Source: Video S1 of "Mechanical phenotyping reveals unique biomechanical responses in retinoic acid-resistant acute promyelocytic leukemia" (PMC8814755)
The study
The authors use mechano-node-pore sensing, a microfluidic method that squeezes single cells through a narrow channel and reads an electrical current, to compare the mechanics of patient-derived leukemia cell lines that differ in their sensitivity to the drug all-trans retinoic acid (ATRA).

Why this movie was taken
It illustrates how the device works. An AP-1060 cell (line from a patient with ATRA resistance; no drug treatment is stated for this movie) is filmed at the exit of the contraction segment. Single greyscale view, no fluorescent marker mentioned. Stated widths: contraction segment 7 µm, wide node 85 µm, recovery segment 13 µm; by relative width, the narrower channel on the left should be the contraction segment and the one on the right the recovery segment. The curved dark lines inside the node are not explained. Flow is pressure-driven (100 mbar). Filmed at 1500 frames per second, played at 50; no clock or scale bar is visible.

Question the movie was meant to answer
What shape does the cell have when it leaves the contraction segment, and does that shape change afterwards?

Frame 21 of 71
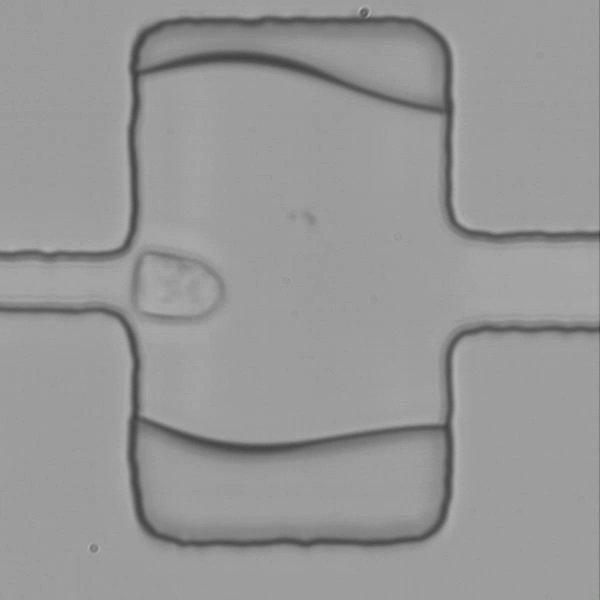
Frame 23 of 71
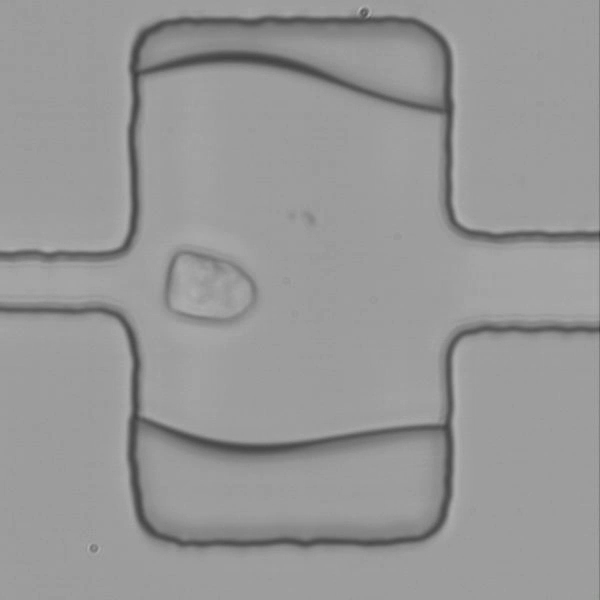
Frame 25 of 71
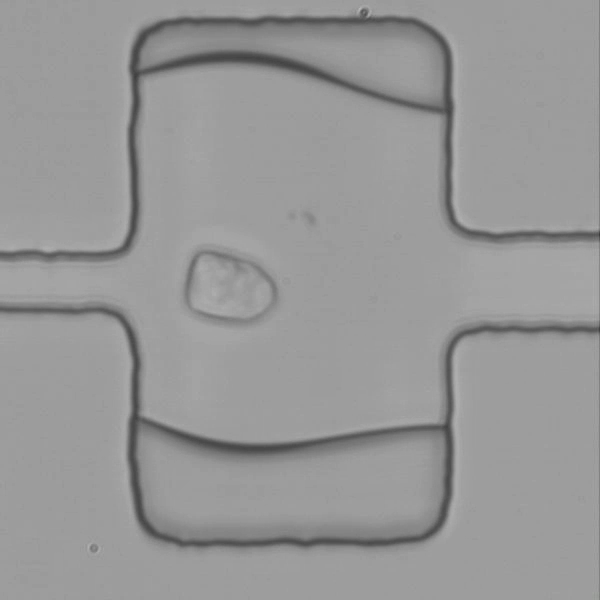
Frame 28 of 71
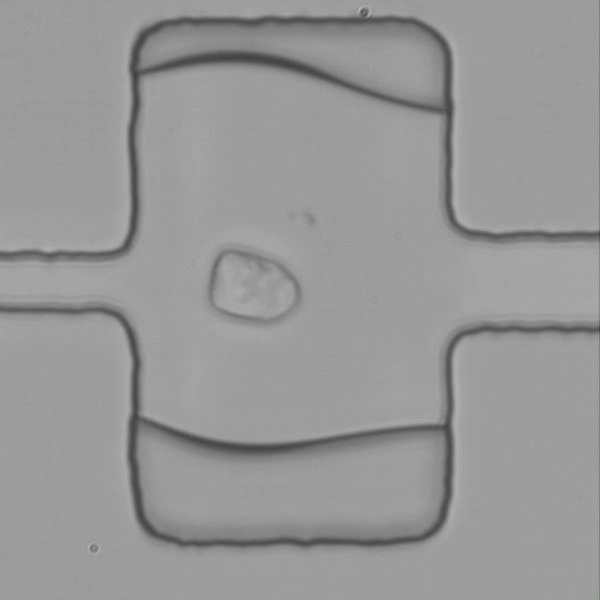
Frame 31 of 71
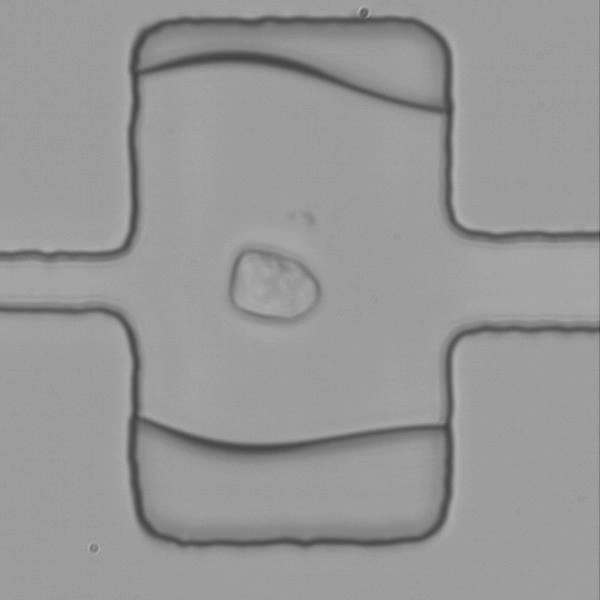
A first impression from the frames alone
The cell recovers in two steps and reaches the recovery segment still bullet-shaped. Seen: the cell has widened to about 11 µm within 1-2 ms of release, then its length-to-width ratio falls only from about 1.42 to 1.34 over some 17 ms, and it leaves view with a blunt rear. Inference: a fast elastic response of the cortex followed by a much slower element (cytoplasm, nucleus or cytoskeleton) fits better than one relaxation time. HL-60 values cited in the notes imply about 10 ms, so this cell looks slower or partly plastic. The rounding is seen in the slow, nearly steady mid-node flow, which makes the stream a weak explanation. This is one cell, and its shape before the squeeze is unseen.

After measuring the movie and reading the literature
Squeezed leukemia cell only partly rounds up
After leaving a 7 µm channel, one filmed leukemia cell widens to 10 µm within about 1 ms, rounds slightly over the next 15-20 ms, and leaves view still bullet-shaped, as expected if full recovery takes around a hundred milliseconds or more.

One leukemia cell (1 of 1 cells, one movie), squeezed for about 0.18 s in a 7 µm channel, comes out as a bullet. What cannot be tested comes first: its shape before the squeeze, its height, anything after 22 ms, and the drug or lamin experiments. One test went against the two-step claim. Before the stream speeds up (frames 21-42), the length-to-width ratio fits a single exponential to a round cell, about 76 ms, as well as a curve with a plateau.

The observation holds. The rear is still in the channel at frame 20 and free at frame 21, when the cell is already 10.0 µm wide. The ratio then falls from 1.42 to 1.34 and circularity rises from 0.91 to 0.94, and the cell enters the recovery segment with a blunt rear. A rigid copy moved along the same path stays at 1.41-1.42. The 11 µm width was a tilted box; the true width is 10.0 rising to about 10.5 µm.

The interpretation is partly supported. If the confined state is counted, one exponential fails and two fit, so a fast release followed by a slow part is likely. But this leans on one point set by the walls, and in a channel 12.9 µm high part of the widening is probably a tall cross-section becoming round. After release, the answer depends on the measure: the ratio needs only one term, while circularity levels off with about 8.7 ms in every window. Corners that relax faster than overall elongation could explain that difference without a second material. The late plateau in the ratio coincides with acceleration into the next segment. Cortex, cytoplasm, nucleus and plasticity are untested.

The incomplete recovery is expected from the source paper. Its legend says cells leave as bullets and round later. Untreated AP-1060 medians are about 0.26-0.33 s, with a whisker down to about 0.09 s. Those medians are too slow for this cell, but 76-83 ms lies within the stated 20-800 ms range, so it may just be a fast cell. The paper's fit uses about one point per 55 ms and I found no shape trace or early stage in the parts read.

Published HL60 values imply about 8.6 ms, close to the circularity time, and HL60 relaxation depends on the descriptor chosen. Instant, exponential and residual recovery has been fitted in chondrocytes. What is left as new is a set of numbers for one cell in its first 22 ms. Many cells, filmed before and for over 300 ms after the squeeze in a segment without acceleration, would decide it.

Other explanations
1. Free-phase AR is a single exponential to round, ~76-83 ms. For: equal fit before acceleration; inside the paper's range. Against: circularity levels off at ~9 ms; residuals correlate once frames to 49 are included (0.35). 50% for AR.

2. Different shape features relax at different rates in one material: corners (higher modes) faster than elongation, as under cortical tension. For: fitted mode 2 tau 19 ms, mode 3 tau 4.4 ms; mode 4 falls by half while mode 2 falls by less than a fifth. Mode 4 tau, 14±5 ms, is not well ordered. 50%; this would explain circularity without a second material element.

3. The first step is partly a change seen in projection. Channel height is 12.9 µm; length hardly changes while width rises 7 to 10 µm, so a tall cross-section probably becomes rounder. Height unseen. 60% contributes.

4. Flow makes the plateau. AR levels at frames 44-50, where the cell accelerates (slope 0.0005±0.001/ms), and rises 1.34 to 1.36 at 49-53. Support has grown, since the plateau is not needed without those frames. 55%. Flow as cause of the earlier fall: 5%.

5. Non-round resting shape or plastic set: 15%; shape before the squeeze unseen.

6. Roll about the long axis: 15%; area changes only 1%, in-plane tilt does not affect AR.

7. Tracking or compression artefact: under 3%.

8. Power law: worse than exponential-to-plateau for AR (AICc -279 against -329) but over one decade of time.

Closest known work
Nearest opened: PMC8814755 (source). Same cell line and device, bullet at exit, slow single-tau recovery. Left as new: optical numbers for one cell in its first 22 ms.

PMC6346011 (opened, passages): HL60 dynamic deformability cytometry; viscosity 3.43 Pa s and modulus 0.40 kPa imply ~8.6 ms (my arithmetic), near the circularity tau here. Differs: hydrodynamic loading, no wall contact, measured while deforming.

PMC9054269 (opened, passages): HL60 relaxation dynamics depend on the shape descriptor, as AR and circularity do here.

PMC5958920 (opened, passages): original mechano-NPS; sorts cells into instant, transient (up to 40 ms) and prolonged recovery; no stages within one cell in the passages read.

PMC12340534 (opened, passages): compressed chondrocytes fitted as instantaneous elastic + exponential + permanent strain, recovery ~40 s. Same form, other cell and timescale.

PMC7075927 (abstract only): fast and slow power-law relaxation in twelve cell lines by AFM.

PMC10366299, PMC12055957, PMC12313328 (opened, passages): HL-60, PC-3, K-562 constriction models and HL60 relaxing in a cavity; hydrodynamic squeeze.

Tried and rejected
Threshold masks: include the halo, little trend, distorted near walls; replaced by rim tracing. Frame 20 left out of fits (rear still inside the channel). Confined width: cell edge merges with wall, so two bounds were used. Decay of circularity to a circle: poor fit, correlated residuals. My earlier claim that AR shows relaxation faster than the paper's tau: narrowed, since one ~76 ms exponential fits before acceleration and lies within the paper's range. The first reader's 11 µm: rejected as tilt. 'Slower than HL-60': true for AR (20-83 ms depending on model), not for circularity (~9 ms), so not decided. Ten literature searches found no imaging study of staged recovery in APL cells in this openly licensed set.

